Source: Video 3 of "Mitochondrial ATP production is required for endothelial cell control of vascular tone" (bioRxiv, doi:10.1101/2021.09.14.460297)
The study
The authors image the endothelium of intact arteries from rats and mice, cut open and pinned flat, and use inhibitors to test what part mitochondrial ATP production plays in endothelial calcium signalling and in control of artery diameter.

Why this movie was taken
It is one of a set comparing calcium activity in the same field of cells before (left half) and after (right half) incubation with oligomycin (2.4 µM), an inhibitor of the mitochondrial ATP synthase; here the stimulus is flow of physiological saline (1.5 ml/min). The artery appears to be rat mesenteric. Cells carry the calcium indicator Cal-520. Each half has an F/F0 image (fluorescence relative to baseline; blue 1.0 to red 1.5), a map of 196 cell locations, traces from five randomly selected, colour-matched cells, and a heatmap with one row per cell. Traces and heatmap fill in as time advances. The word 'Flow' and an arrow mark when flow starts, after a baseline of about 30 s. Imaging was at 10 Hz; each recording lasts 2 min. Scale bar 50 µm.

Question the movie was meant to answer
How does endothelial calcium activity behave without and with flow, and does oligomycin treatment make any difference to it?

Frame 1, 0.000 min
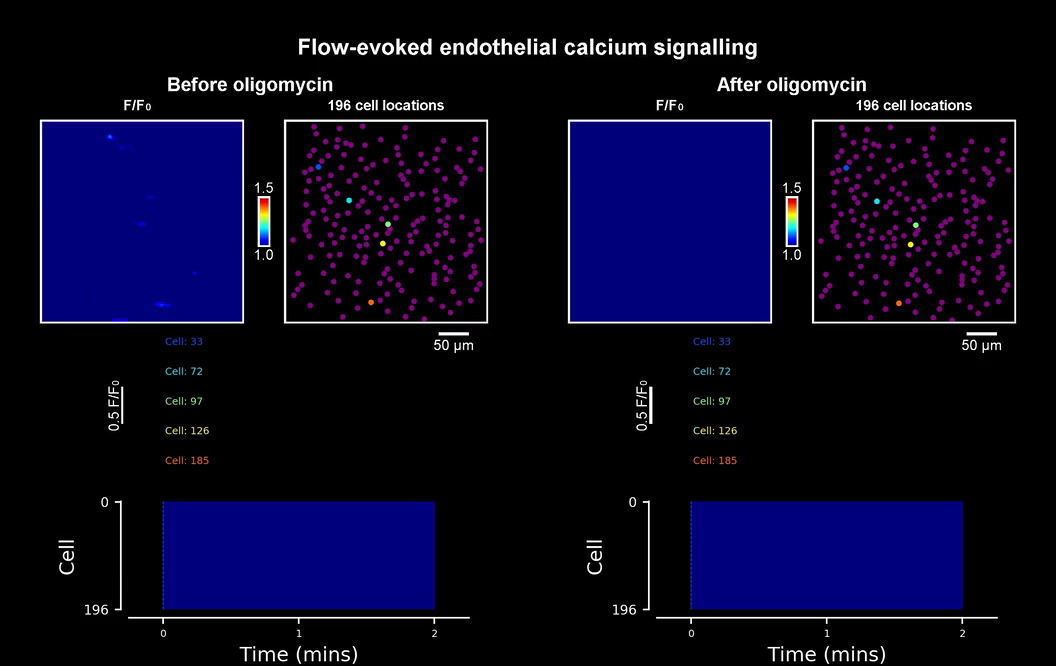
The endothelium is a single sheet of flat cells lining the artery, exposed here by opening the vessel, and Cal-520 reports free cytosolic calcium in 196 of them. In resting cells, pumps using ATP keep cytosolic calcium low by moving it into the endoplasmic reticulum and out of the cell. Other work shows that IP3 receptors release this store in local puffs that can grow into cell-wide waves, and that flow can promote release and calcium entry. The calcium then drives nitric oxide production and opens potassium channels, relaxing the underlying muscle. Oligomycin blocks the mitochondrial ATP synthase, so comparing the same cells before and after asks whether this signalling needs mitochondrial ATP or can run on other supplies, such as the glycolysis that endothelial cells rely on heavily.

The sheet is now at rest, without flow. Before oligomycin, nearly all cells sit at baseline, but a few scattered sites, brightest near opposite edges of the field, show faint, confined rises, probably spontaneous local store release. After oligomycin, no cell is visibly active. One instant cannot establish a drug effect, because spontaneous events are brief and sparse and F/F0 hides any shift in absolute resting calcium. The traces and heatmaps hold no history yet.

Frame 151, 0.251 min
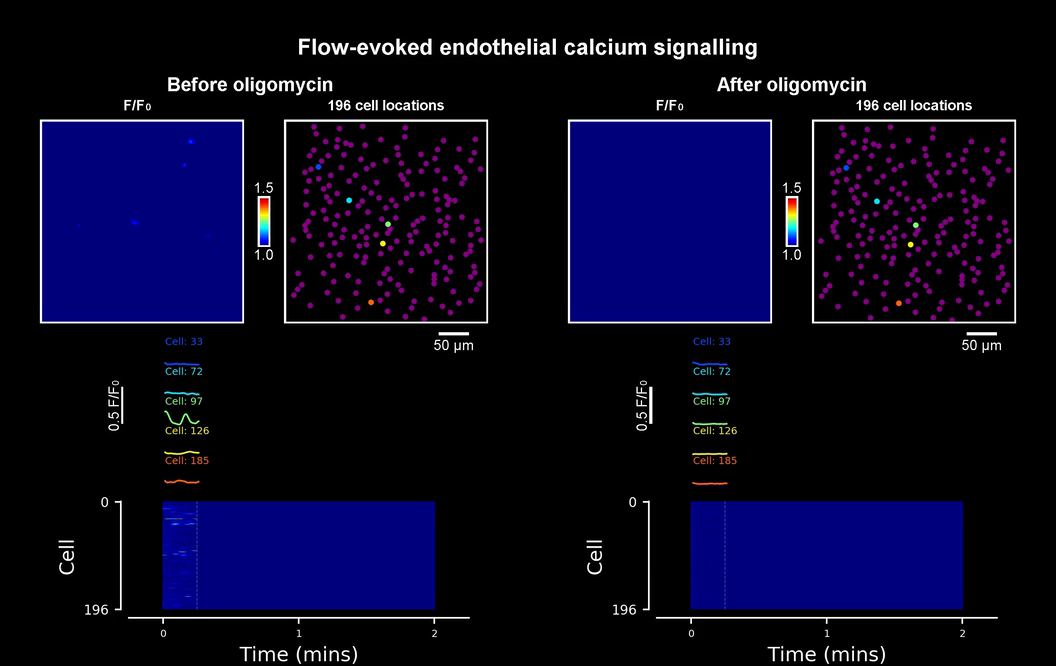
Before oligomycin, the resting endothelium keeps producing brief, local calcium events without flow. Different sites brighten and fade within seconds, and no rise spreads across the sheet. A small subset of cells supplies most of the activity: several heatmap rows show repeated events, while most stay near baseline. Cell 97 recovers from a rise already under way at the start, then fires again about 10 s in, by roughly 0.15 F/F0, and recovers within a few seconds. The other four traced cells barely move. Repeated firing fits IP3 receptors releasing calcium and pumps clearing it and refilling the store, though the source is not tested here.

After oligomycin, all five traces and the whole heatmap have stayed flat for 15 s, so the initial silence was not just a chance instant. Loss of mitochondrial ATP probably suppresses spontaneous release, but run-down between recordings is also possible. Flat F/F0 cannot show whether the stores are empty or still full but not releasing.

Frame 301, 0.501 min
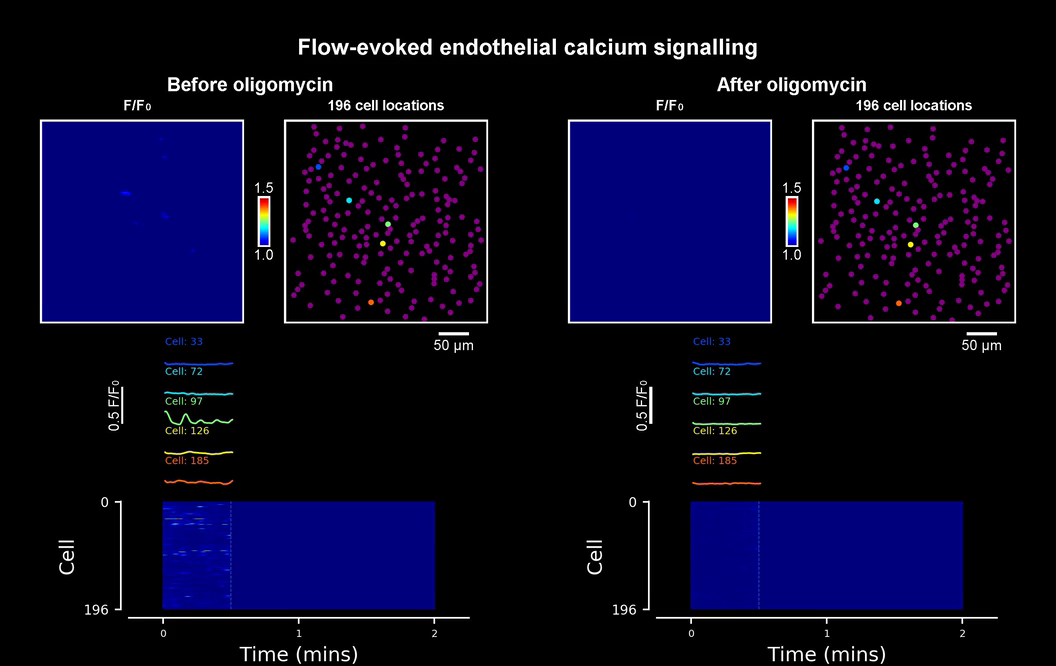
The endothelium before oligomycin completes its resting baseline still firing sparsely and locally. Sites in different parts of the sheet light up and fade within seconds, none starts a spreading wave, and the heatmap shows many of the same rows firing again. The active cells therefore seem to be a persistent subset, perhaps with more IP3 or more sensitive receptors.

Cell 97 fires twice more, at roughly 17 and 24 s, and turns up again as the baseline ends. These events keep an interval of about 7 s, but each rise is only about 0.05 F/F0, less than half of its 10 s event. A steady interval with a smaller size could mean incomplete store refilling, falling IP3 or fewer release sites recruited; the trace cannot separate these. Cell 185 also turns up slightly at the end, too little to call a response, and no flow marker has appeared yet.

After oligomycin, the traces and heatmap stay essentially flat for the full 30 s, strengthening the case that resting release is suppressed, although run-down remains possible.

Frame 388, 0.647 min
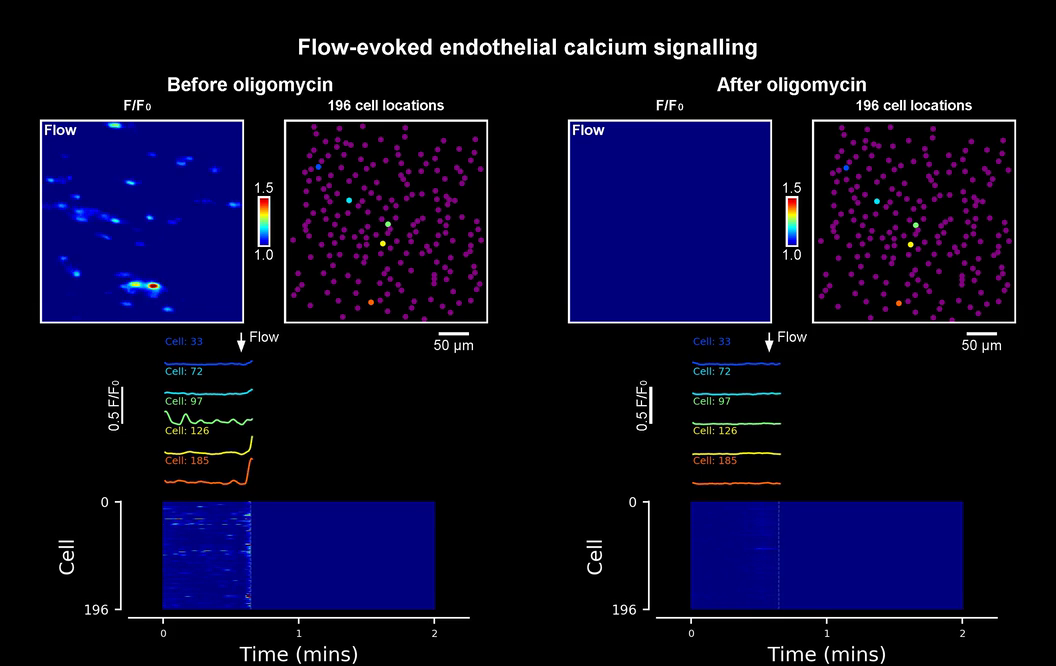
Flow switches the untreated endothelium from sparse resting firing to recruitment of many cells. The marker appears about 33.5 s in. One strong site lights up within roughly 2 s, and by about 4 to 5 s dozens of separate sites are active. They arise across the sheet without an advancing front, suggesting that cells respond individually with different sensitivities, although neighbours around the strongest focus may influence each other.

Cell 185 rises by about 0.3 F/F0, cell 126 follows by more than 0.1, and cells 33 and 72 only begin to turn upward. Cell 97, the most active of the five at rest, has risen only slightly, so in this one cell frequent resting firing does not bring an early, strong flow response. The staggered onset fits IP3 building up until receptors open. In rat carotid endothelium, flow acts through released acetylcholine, phospholipase C and IP3 receptors, with calcium entry sustaining the response (PMC5157078); this movie does not test that route.

After oligomycin, the same five cells stay flat and the F/F0 image stays dark, so these first seconds of flow have not overcome the suppression. A slower response remains possible.

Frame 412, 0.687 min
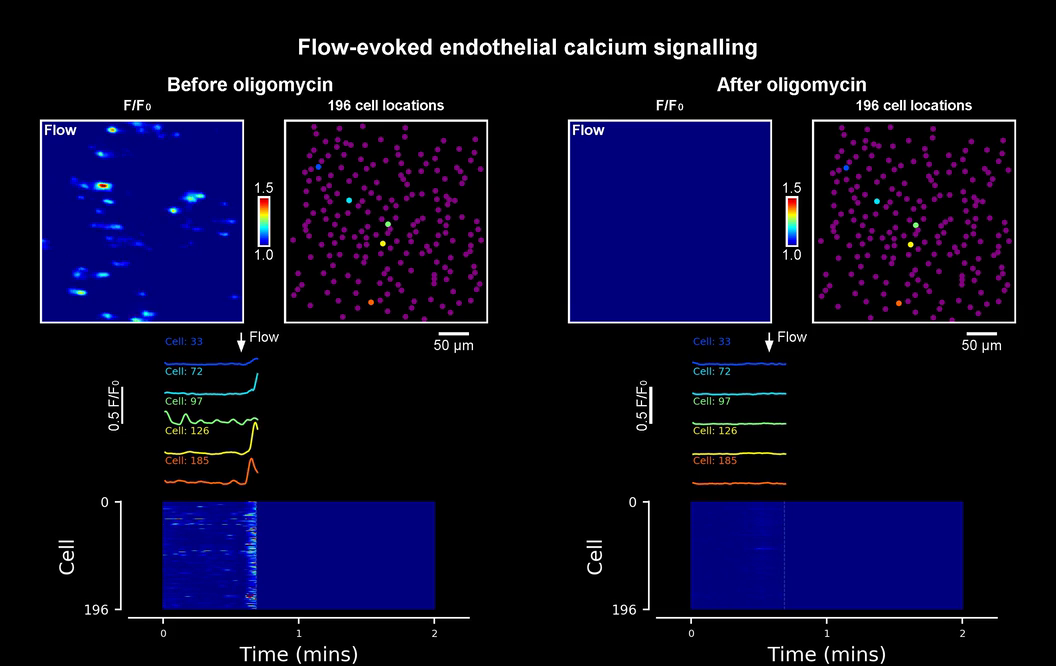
The untreated endothelium is now recruiting cells in succession, with early responders recovering while later ones fire. Cell 185 has peaked and lost over a third of its rise in about 2 s, cell 126 has just turned over after climbing about 0.4 F/F0, cell 72 is rising steeply, and cells 33 and 97 have risen by less than 0.1. Flow continues throughout, so the early declines probably reflect release channels closing and pumps clearing calcium. About half of the heatmap rows are now strongly raised.

The strongest early focus passes to a site roughly one cell spacing away, then fades as other, distant sites peak. That short hop could be a local relay between neighbours, a cluster of similarly sensitive cells, or separate release sites firing in turn. In rat carotid arteries, endothelial cells of similar acetylcholine sensitivity do lie in clusters and pass calcium signals to neighbours (PMC4836367). No front crosses the sheet, which still favours local thresholds over a sheet-wide wave.

After oligomycin, all five cells remain flat about 7 to 8 s into flow, by which time four of them are rising or have peaked in the untreated recording. A simple delay of a few seconds is becoming less likely, but run-down is not excluded.

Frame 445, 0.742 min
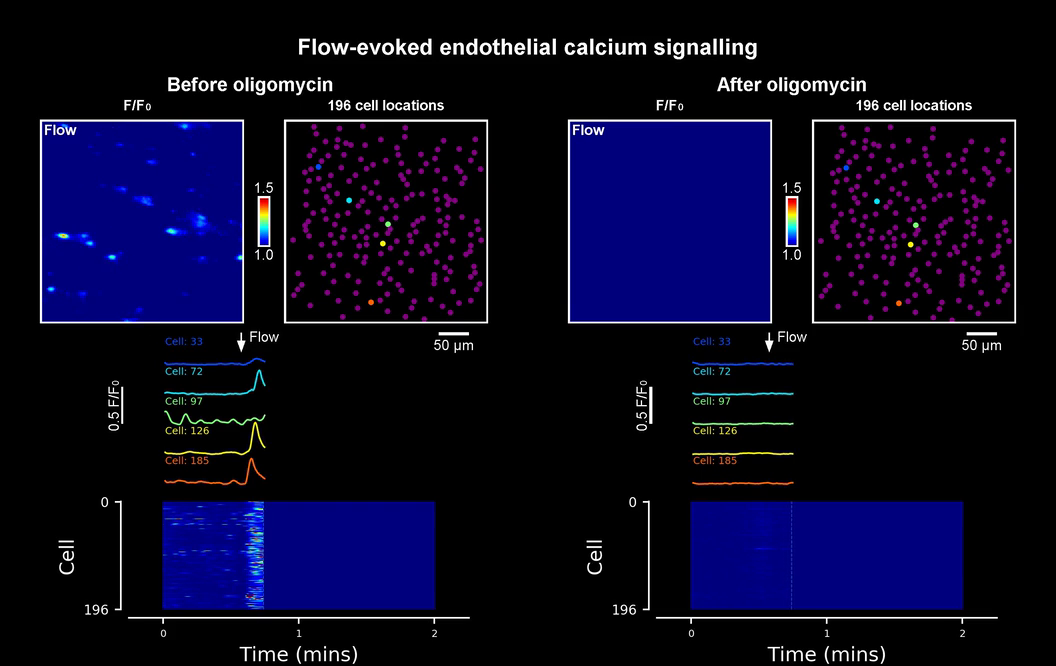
The untreated endothelium is passing the crest of its first flow response, with recovery now outpacing recruitment. Cell 72 peaks at about 0.3 F/F0 and has already lost roughly half of that, while cells 126 and 185 have each recovered more than three-quarters of their rise. Cell 33 manages only a small bump. These peaks come a second or two apart, and each transient stays above half its height for about 4 s although flow continues, so each cell seems to produce its own brief transient, probably as IP3 receptors inactivate and pumps clear calcium. Because cells peak at different times, the heatmap average is still about three-quarters of its maximum.

The F/F0 image marks mainly the upstroke, peaking about 1 s before a cell's trace, so a fading site means that calcium has stopped rising, not that it has recovered. A few late sites still light up. One broad patch, perhaps wider recruitment within a cell or a few neighbours together, builds and fades within about 2 s, and a separate site near the opposite edge then brightens. No front links them. Nearly all heatmap rows have now responded, with different strengths.

After oligomycin, the same cells remain flat about 11 s into flow, having missed the peak of the untreated response. That argues further against a short delay, though not against run-down.

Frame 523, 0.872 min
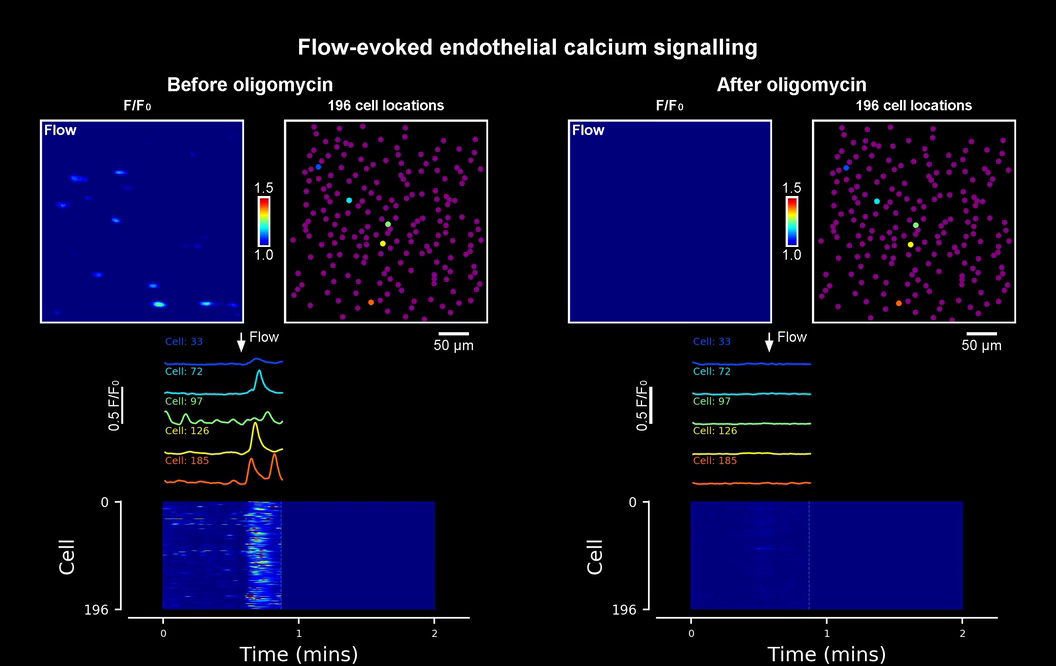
The untreated endothelium stops recruiting many cells at once, while calcium in the sheet falls only gradually. New upstrokes drop to a few weak sites about 47 s in, yet the heatmap average is then still about half of its peak, and it levels off near a third of the peak from about 48 s. The shared response is therefore declining but not over. Strong isolated sites then reappear.

Cell 185 rises again within about 2 s to slightly above its first peak, roughly 10 s after that peak, and recovers as quickly. Its release sites and stored calcium were therefore available again, unless entry supplied the second rise. Cells 72 and 126 have returned near baseline without a clear second event so far, so cells differ at least in how soon they can refire. Cell 97 rises by only about 0.15 F/F0, like its resting event at 10 s, so flow need not be the cause.

After cell 185 fires, several sites along the same edge of the field light up in turn, perhaps by local relay or by chance.

After oligomycin, the five traces stay flat about 19 s into flow and the heatmap holds at most barely perceptible changes, which had begun before flow, so this later phase is missing too.

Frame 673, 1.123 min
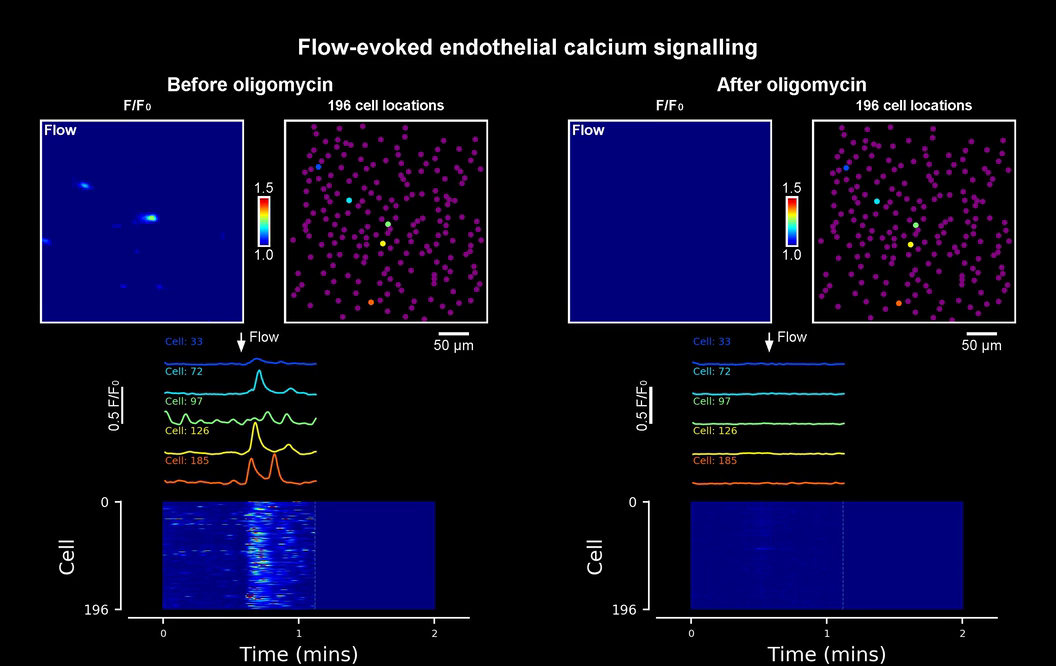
The untreated endothelium, still under flow, passes from a low shared tail into scattered repeat firing. The heatmap average holds near a third of its peak until about 58 s, then falls by about 65 s to within twice its resting level, although strong events remain more frequent than at rest. Small groups of sites light up and fade in different parts of the sheet, some strongly at about 56 and 59 s, with no spreading front.

Cells 72 and 126 fire again during the tail, roughly 14 s after their first peaks, at only about a quarter of the original size. Cell 185 refired fully after 10 s but has since stayed quiet. Refiring is therefore common, but its delay and size differ between cells. The smaller repeats could reflect partly refilled stores, lingering IP3 receptor inactivation or falling IP3, and the traces cannot separate these. Cell 97 peaks once more at about 55 s, about 8 s after its previous event, then stays quiet for longer than at rest. It turns up only at the end, as a site close to it brightens.

After oligomycin, the traces stay flat more than 30 s into flow, so the repeat events are missing as well as the first transient.

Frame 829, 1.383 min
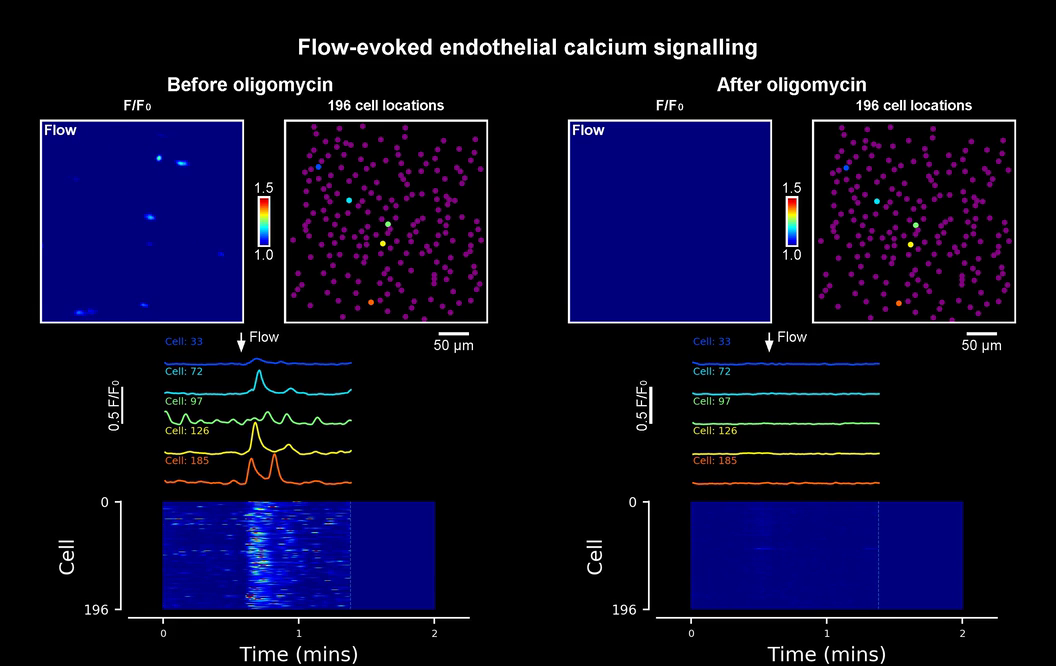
The untreated endothelium remains in sparse, asynchronous firing under continuous flow, without another shared transient. Most sites brighten and fade within a few seconds, and near-quiet moments alternate with small clusters of activity, though events are still more frequent than before flow. One pinpoint site behaves differently: it lights up at about 76 s and stays lit to the end of this interval, which suggests sustained local release or entry, unless the signal is not cellular.

The site beside cell 97 that was bright at 1.123 min is active again about 16 s later, so some places can release repeatedly. The heatmap shows short, scattered events rather than a new column. Flow therefore appears to trigger one strong recruitment followed by partial adaptation, perhaps because shear sensing or IP3 production declines, or because receptors and stores have not fully recovered.

Cells 126 and 185 show only minor ripples, and cell 72 just begins to turn upward. Cell 97 fires at about 68 s and again, more weakly, as this interval ends. Those intervals, about 14 s each, are roughly twice its resting interval of about 7 s, so this cell has slowed under flow.

After oligomycin, all five traces stay flat nearly 50 s into flow. A late flow response has not appeared, although run-down remains possible.

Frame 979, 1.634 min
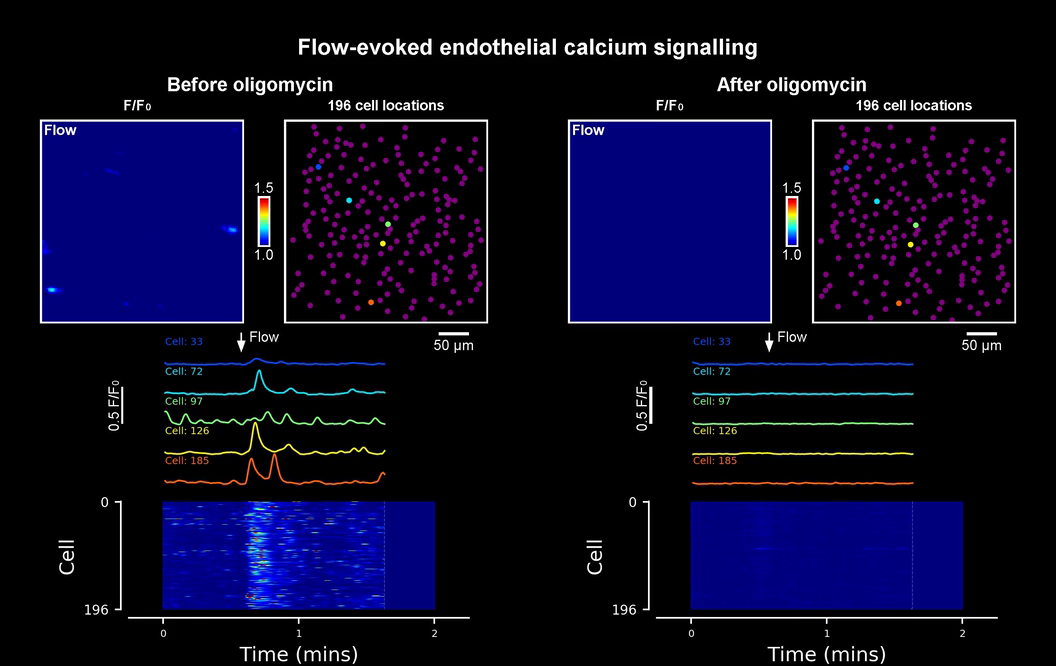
The untreated endothelium stays in its adapted state under flow, with cells firing small, separate events and no new shared transient. Cell 72 completes a low bump at about 84 s, cell 126 gives two weak ones about 4 s apart, and cell 97 fires at about 94 s, some 11 s after its small event at 83 s, still slower than at rest. A few sites light up at a time, scattered across the sheet and with no front. The pinpoint site goes out at about 94 s after some 17 s, roughly ten times as long as a typical site stays lit.

Cell 185 is the most informative. After nearly 50 s of little more than ripples it rises again, to only about a third of its second peak, and is already turning over. Since it had refired fully after just 10 s, slow store refilling is a poor explanation for this smaller event. A weaker drive, such as falling IP3 under sustained flow, seems more likely, though a gradual net loss of stored calcium remains possible.

After oligomycin, all five cells are still flat more than a minute into flow, so these late, small events are missing too.

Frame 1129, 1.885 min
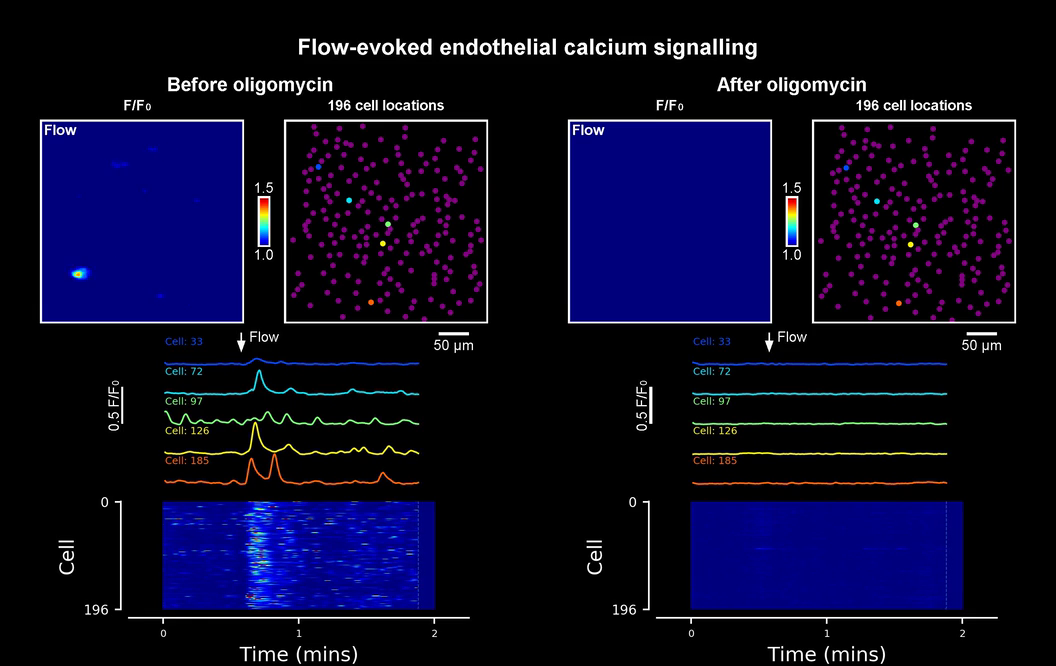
Late in the flow period, the untreated endothelium still fires as separate cells, and some can still release calcium strongly. At about 99 s one site reaches nearly the top of the F/F0 scale. The same site had fired strongly at about 52 s, so its ability to release has not declined. After cell 185 recovers from its third event, cell 126 fires at about 100 s. That rise nearly matches its first repeat at about 55 s and slightly exceeds the two weak events in between. This tempers my suggestion of a steadily falling drive: release sizes fluctuate within a cell, probably because the number of IP3 receptors recruited varies. Cell 72 gives only a slight bump, cell 97 a low, broad one about 13 s after its previous event, and cell 33 does almost nothing.

At the end, another isolated site reaches a high F/F0 about 2.5 s after a fainter site roughly two cell spacings away. That could be local relay or coincidence. Both strong sites show that calcium is still available there, so a sheet-wide loss of stored calcium is unlikely to explain the adaptation.

After oligomycin, all five cells stay flat nearly 80 s into flow, and no strong isolated event appears.

